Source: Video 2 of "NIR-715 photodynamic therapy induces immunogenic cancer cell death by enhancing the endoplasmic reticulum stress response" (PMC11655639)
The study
The authors made a near-infrared fluorescent probe, NIR-715, that produces singlet oxygen when lit with visible light (a photosensitizer), and test what it does, with and without light, in cultured cancer cells and mouse tumours.

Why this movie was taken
To follow the endoplasmic reticulum (ER) in live KYSE150 human esophageal cancer cells given NIR-715. Cells express GFP-ER, GFP carrying the calreticulin ER-targeting sequence (green). Red is probably NIR-715, as in the paper's confocal figure; blue is not explained for the live imaging (DAPI was used on fixed cells). Cells had 2 h with the probe, then fresh medium, and were imaged by structured illumination super-resolution microscopy (HIS-SIM). Methods mention 24 h of further culture before imaging; light exposure during filming is not described. Single panel, 80 frames. The clock runs 00:00 to 03:57, read as min:s because that gives 3 s per frame, though units are not printed. Scale bar 10 µm.

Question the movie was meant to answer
What happens, if anything, to the form of the ER over time in a cell treated with NIR-715?

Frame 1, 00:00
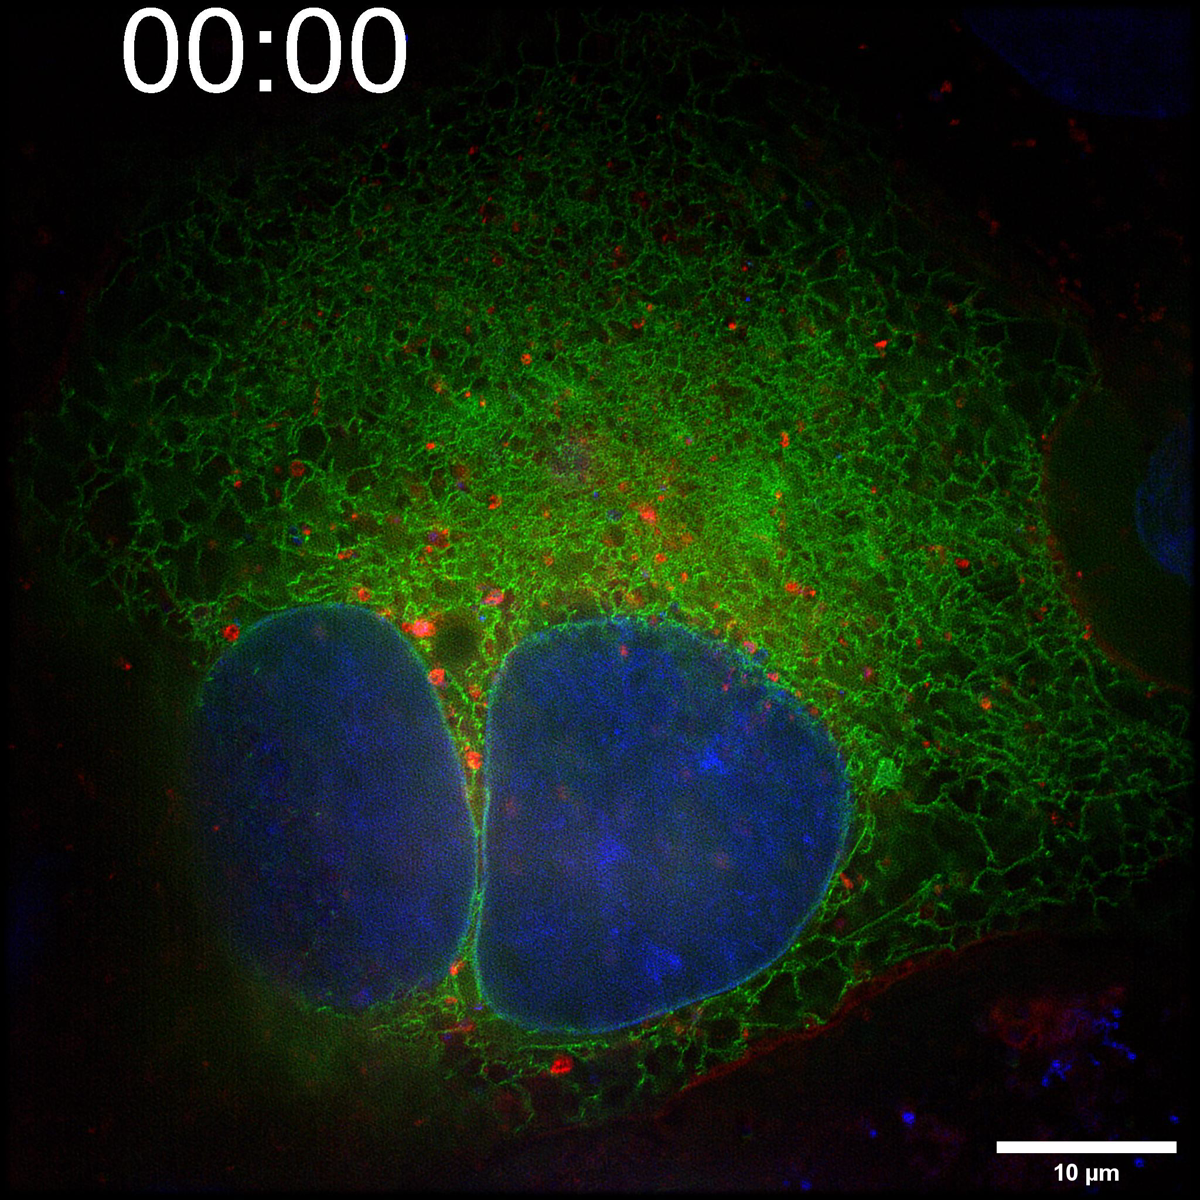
The ER is a single continuous membrane compartment, and in this KYSE150 cell GFP-ER fills it well enough to show its form. The cell seems to be binucleate: two large nuclei, probably marked by a live DNA dye, press together and share one ER. GFP-ER outlines both nuclear envelopes, which are continuous with the ER, then spreads into a dense meshwork beside the nuclei and an open web of tubules toward the cell edge. In other cells, reticulon-type proteins curve these tubules, atlastins fuse them into three-way junctions, and microtubules and motors keep the web extending and rearranging over seconds.

The experiment asks whether NIR-715 disturbs that form. When lit, the probe makes singlet oxygen, which reacts very close to where it arises, oxidising lipids and proteins; the imaging light itself might drive this. The presumed NIR-715 signal is mostly in scattered spots and small rings, several of them in the cleft between the nuclei, which suggests endosomes or lysosomes. It also lines borders with neighbouring cells, so plasma membrane probably carries it too, and dimmer probe in ER membranes can't be excluded.

At this point the ER looks intact: peripheral tubules are thin and connected, with no widespread swelling or fragmentation. The nuclear outlines are smooth except where the larger nucleus carries small DNA-positive buds, under 1 µm across, that project into the ER meshwork beside several probe-positive spots. In other cells, such stalked chromatin buds sit over breaks in the lamina (PMC3206950). Any earlier effect of the probe can't be judged without an untreated cell.

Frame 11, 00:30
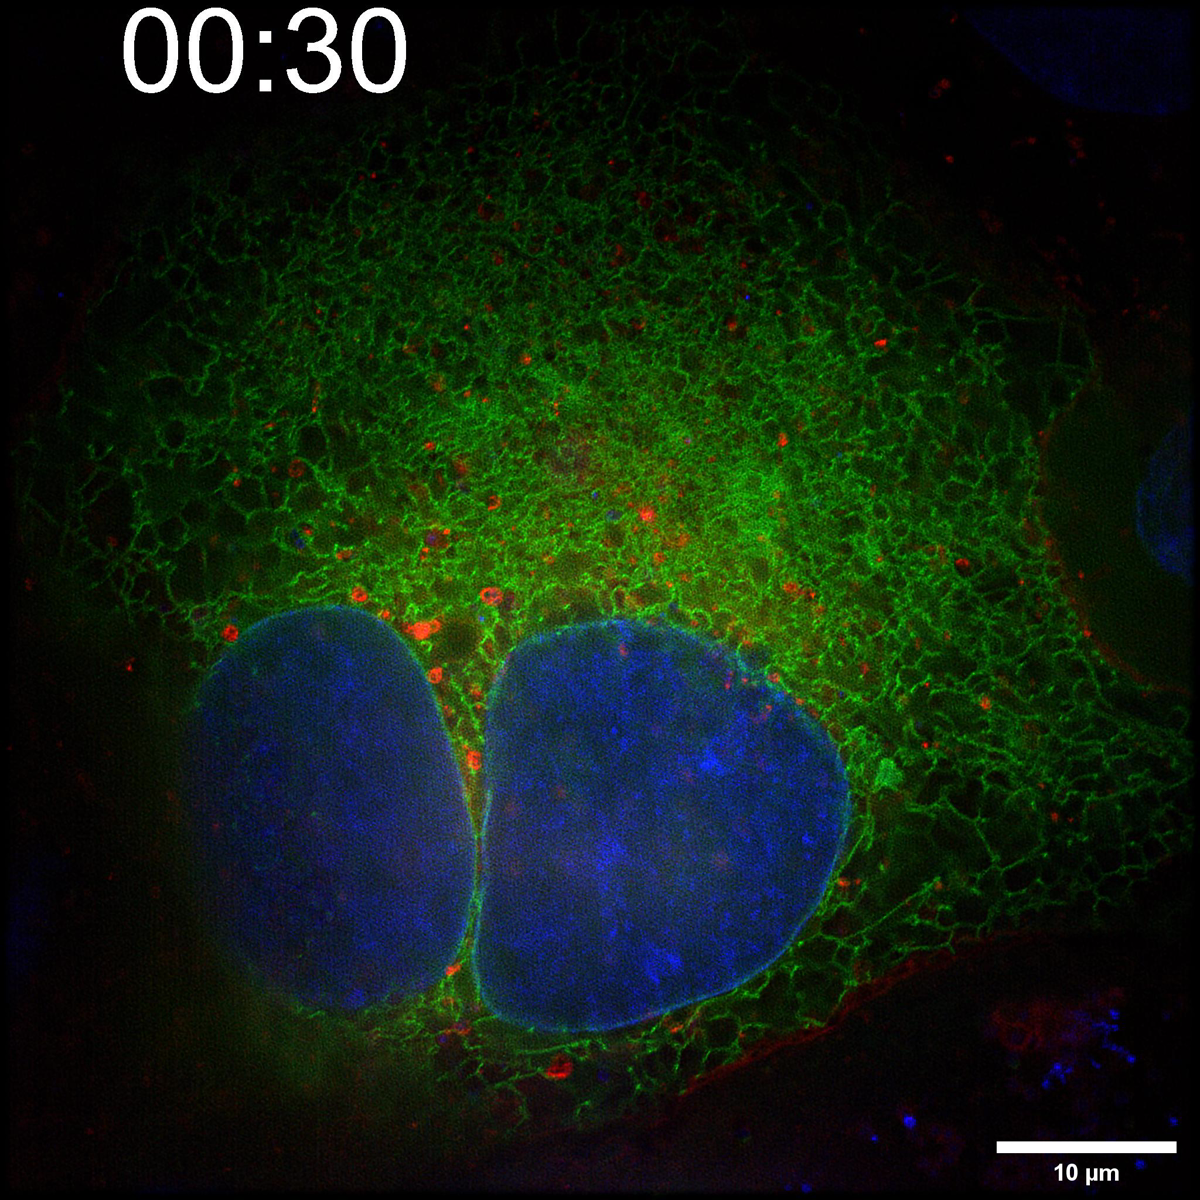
The ER keeps remodelling at its edge without losing its overall form. Over 30 s, tubules in the open web shift and polygons change shape, most clearly near the margin facing the neighbouring cell, where thin straight tubules now reach toward the edge. This fits ordinary motor-driven sliding and junction movement, so the ER is still mobile as well as connected. The dense meshwork and most of both nuclear envelopes hold their outlines, with no clear swelling or breakup.

The larger nucleus changes abruptly at one point. Its small DNA-positive bud keeps a bright stalk and knob until 00:27, then is replaced at 00:30 by a round, DNA-poor body almost 2 µm across, which GFP-ER outlines as it is pushed aside. A step this fast suggests that a weak spot in the envelope gave way and fluid filled the bud, though a round compartment moving into this plane could look similar.

The larger presumed NIR-715 bodies in the cleft between the nuclei barely move, while some smaller spots elsewhere change position, as expected of a mixed endosome-lysosome population. Just above the cleft, one body now reads as a clear ring, with signal probably at its membrane, though it may simply have turned or moved into focus.

GFP-ER and the probe's haze dim slightly, more likely from bleaching or focus than loss of ER. If the probe is bleaching, it is absorbing light and could be making singlet oxygen, but the ER network shows no visible damage yet.

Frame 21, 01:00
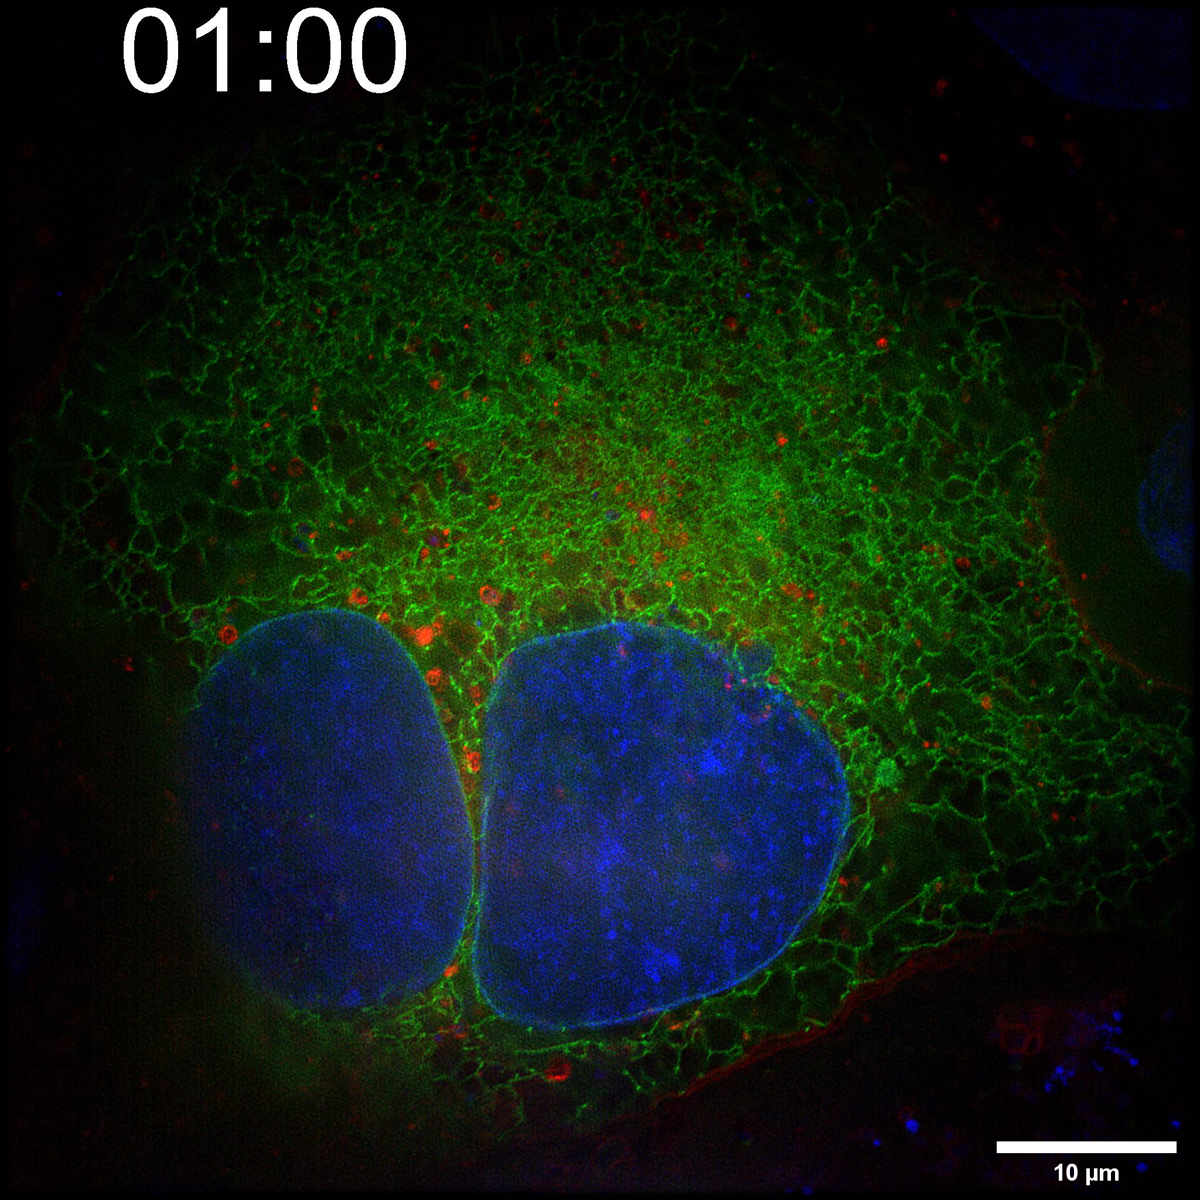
The larger nucleus holds a rounded bleb about 2 µm across, which settles in place of its former bud and fills with DNA-dye signal. The bleb reaches nearly full size by 00:33 and then grows little. Its DNA-dye signal instead rises steadily, from about a third of that in the nucleus beside it to about two-thirds by 01:00. That order suggests a fast herniation of fluid nucleoplasm followed by slower entry of loosened chromatin. In other cells, blebs usually form first and later become sites of nuclear rupture (PMC13761373). GFP-ER lines the bleb's base as well as its sides, so its opening into the nucleus isn't resolved.

The bleb lies beside a cluster of small presumed NIR-715 spots at the envelope, so local singlet-oxygen damage is possible. The bud that preceded it shows the envelope was already weak or deformed here. Focus alone would not easily explain the sudden opening, the displaced ER and the later filling together, but the movie doesn't show whether the envelope has ruptured.

The nucleus's shoulder beside the cleft also flattens slightly, and its base retreats by about 0.2 µm, perhaps as pressure or volume shifts. The ER itself stays connected and keeps remodelling. Its peripheral polygons look slightly more open and some tubules a little beaded, though fading haze could exaggerate both.

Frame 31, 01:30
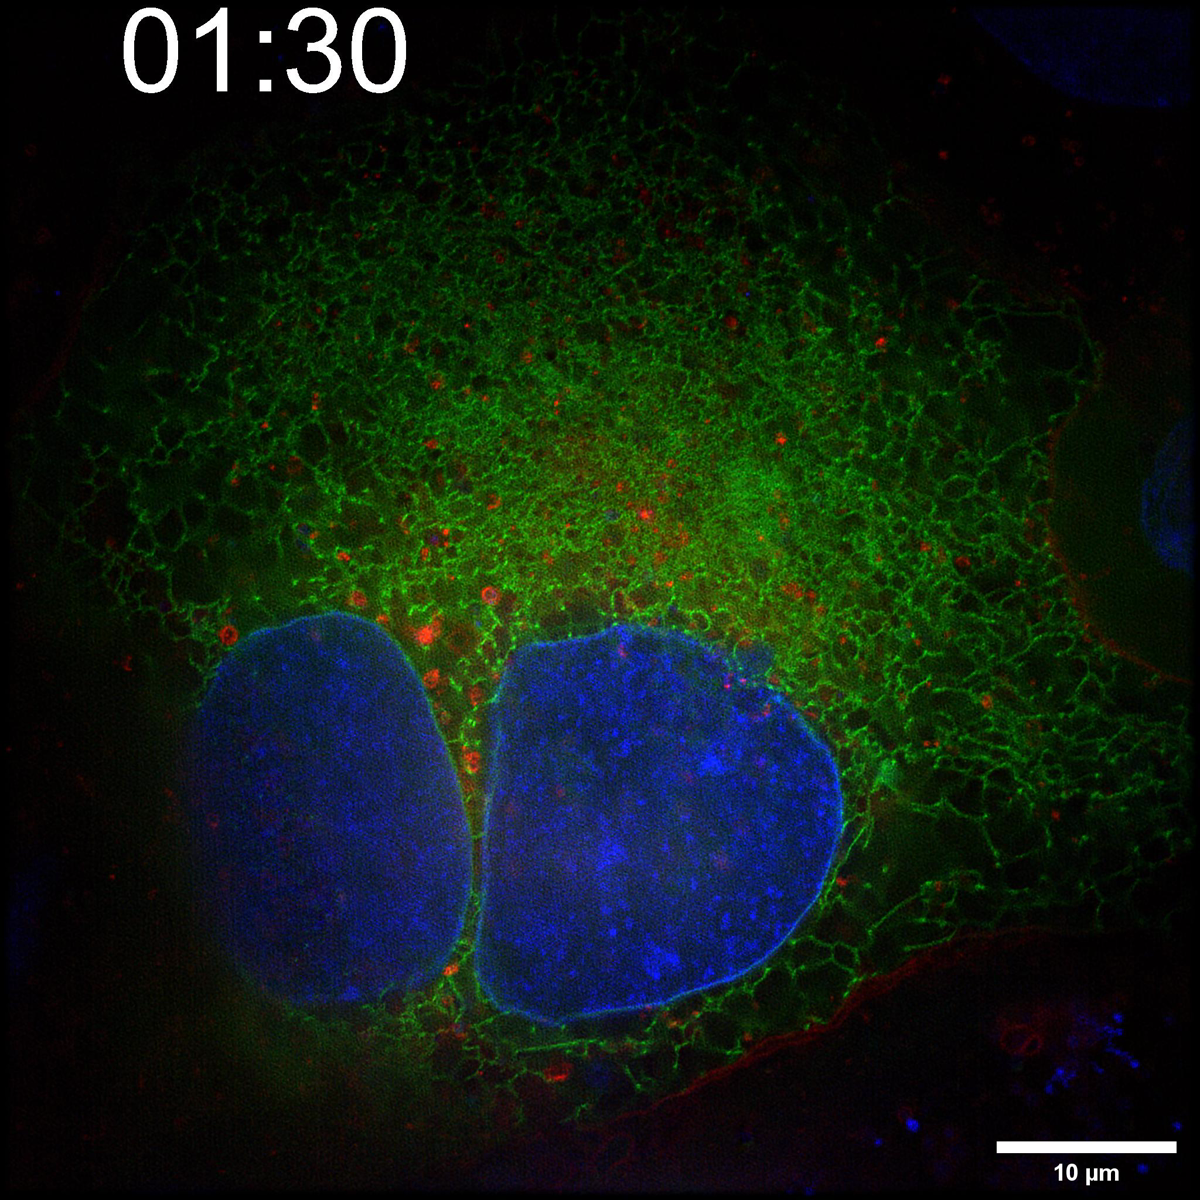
Both nuclei draw in slightly. The larger one pulls its far side and base inward by roughly 0.3–0.4 µm while its main chromatin clumps hardly move, and its shoulder beside the cleft becomes straighter and more angular. Water loss or altered cytoskeletal tension could shrink them, but so could a small change in cell height or focus, since both outlines contract together.

The bleb neither grows nor collapses. Its DNA-dye signal has almost stopped rising, and none visibly spills from it, so the herniation now looks stable.

Over the smaller nucleus, small rings of presumed NIR-715 begin to stand out, each about 0.6–0.8 µm across with a dark centre. They are probably vesicles whose membrane carries the probe, either opening up or moving into focus.

The ER keeps exchanging tubules and junctions. Polygons rearrange on the side facing the neighbouring cell, and a dense ER patch beside the larger nucleus blurs and loses its texture, probably because it shifts in height. At the opposite and far edges fewer fine tubules remain visible, which may be retraction or simply fading GFP-ER. The rest stays connected, without swelling into vesicles, and the probe-positive bodies in the cleft stay put. NIR-715 therefore causes no clear ER breakdown so far.

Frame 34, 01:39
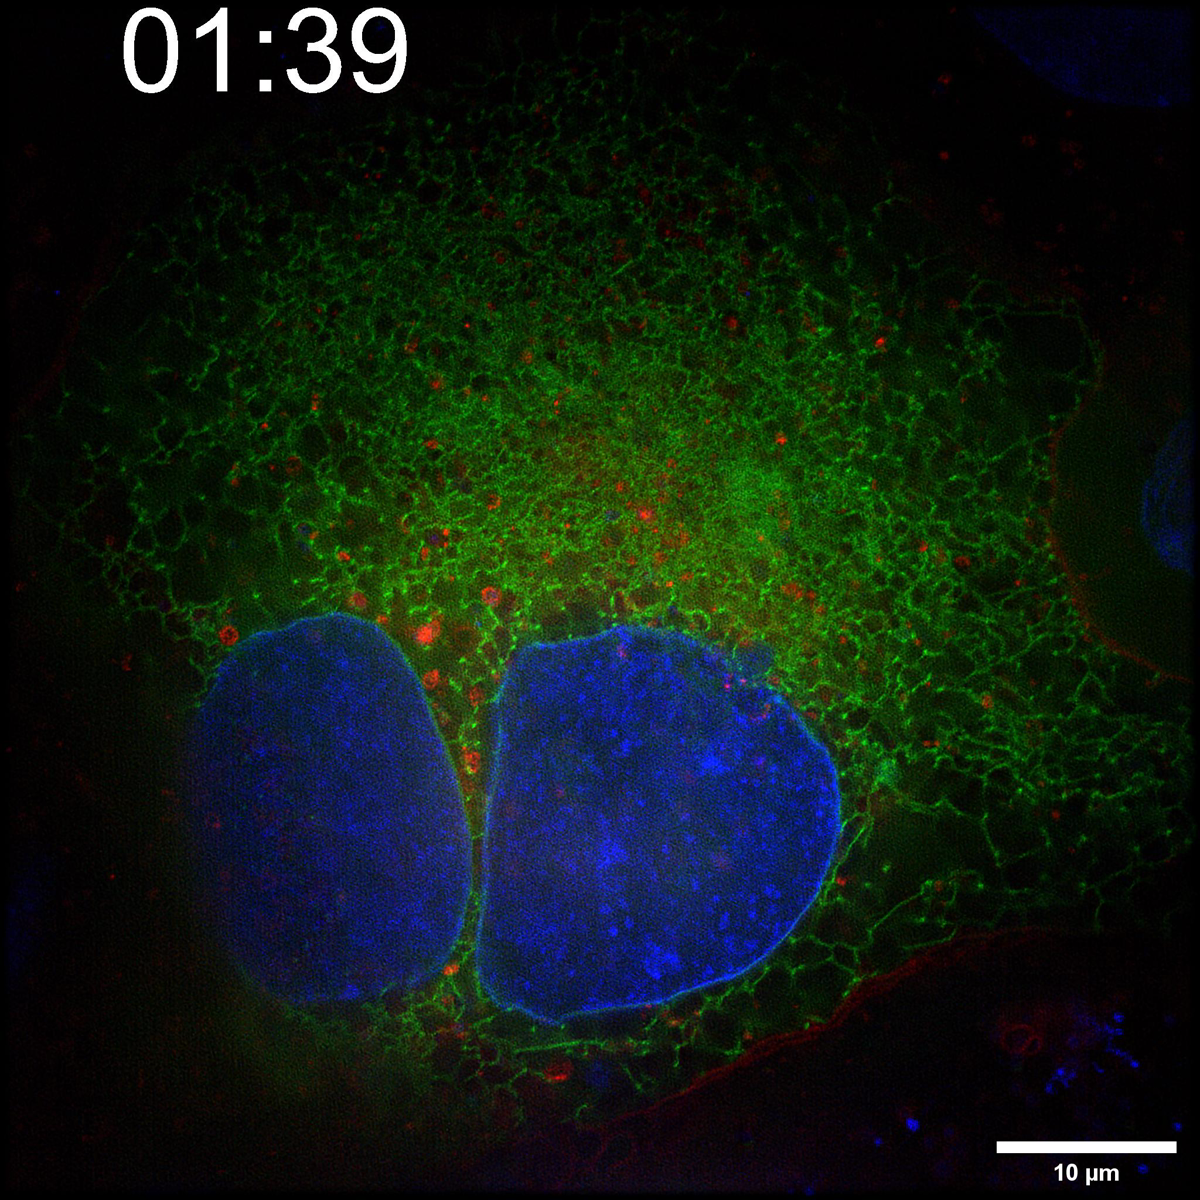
The ER holds its architecture over these 9 s, with only small, local remodelling. Tubules in the open web facing the neighbouring cell shift slightly, but most junctions and polygons can be followed throughout. The ER therefore hasn't collapsed, swollen or frozen, and so short an interval can't show whether its remodelling has slowed.

A fine ER tubule spans the narrow cleft, apparently linking the two nuclear envelopes, and persists throughout. This supports one binucleate cell with a shared ER, though overlapping membranes could look the same.

The larger nucleus continues to draw in. Its base retreats by only about 0.1 µm in these 9 s, but that matches the rate of the preceding 30 s, so a slow, steady process is acting rather than a single jump. The bleb keeps its size and weak DNA-dye signal, with nothing visibly spilling out, which fits a stable herniation.

The larger probe-positive bodies in the cleft remain nearly still. GFP-ER looks slightly fainter at the far margin, where bleaching remains likelier than tubule loss because nearby strands stay continuous.

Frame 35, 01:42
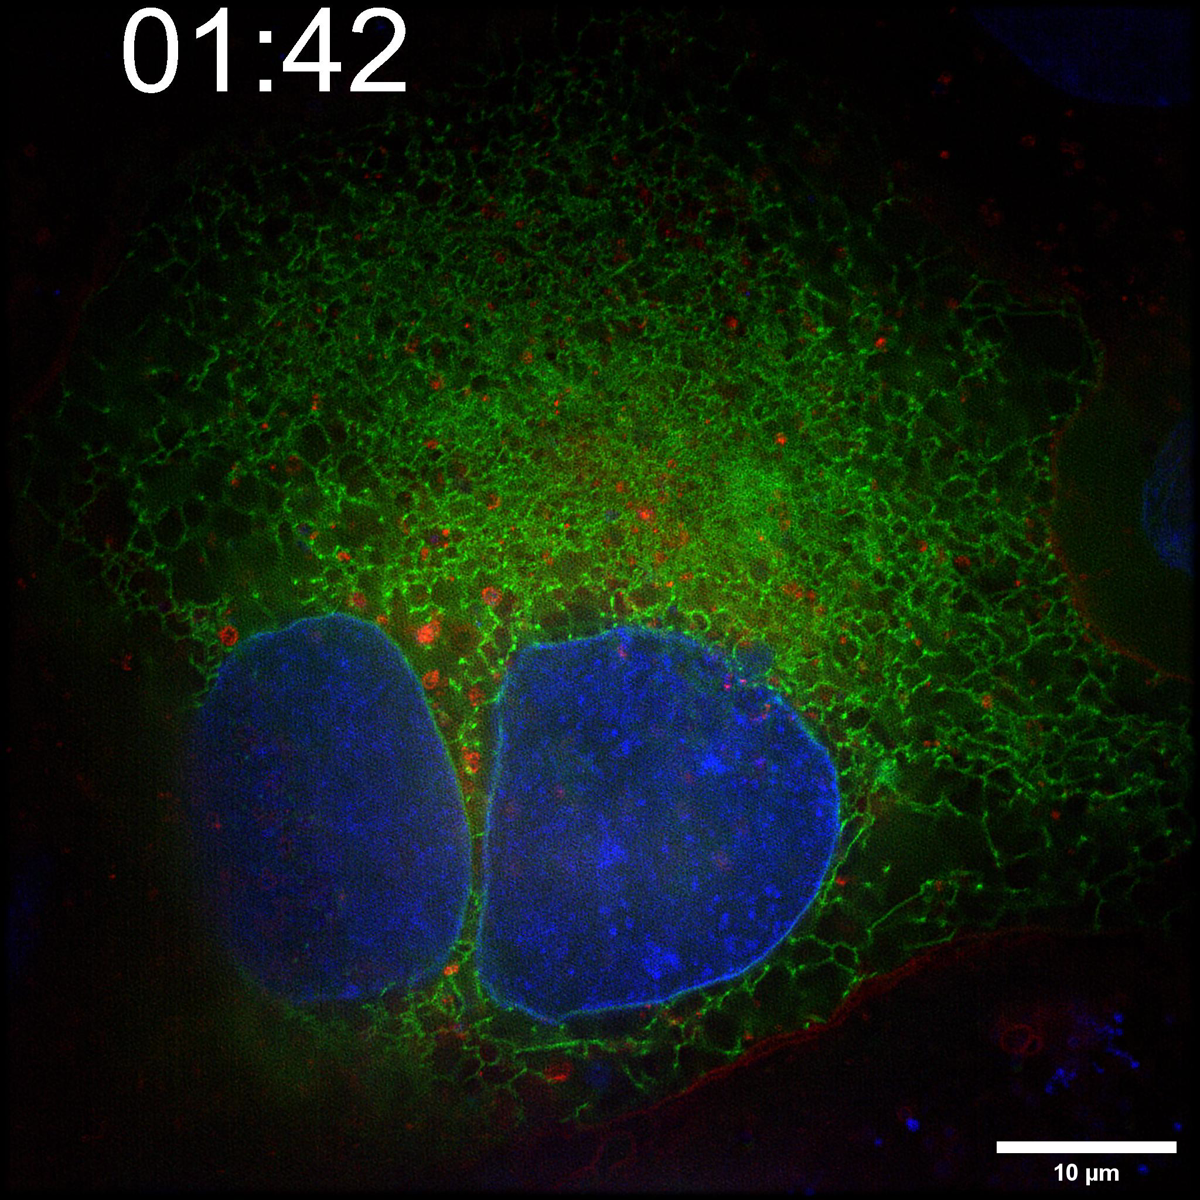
The ER keeps the same architecture over these 3 s, although GFP-ER becomes abruptly brighter, by about 13%, throughout the cell. New GFP can't be made and folded that fast, and ER expansion would add or widen membranes, whereas the same tubules, junctions and polygons can be traced in both frames. The probe background rises and the DNA-dye signal falls by about 5% at the same moment, while nuclei and probe-positive bodies stay equally sharp and in place. A step in how the movie was recorded or scaled is therefore likelier than refocusing or a response to NIR-715.

The brighter signal is still informative: fine tubules reappear in place along the far and side margins. My earlier suggestion of possible retraction there is therefore weaker, as those strands had probably just become too faint to see.

The bleb keeps its size and weak DNA-dye signal, and the tubule across the cleft persists. The ER shows no swelling or fragmentation, but its brightness can't be used to measure how much ER there is.

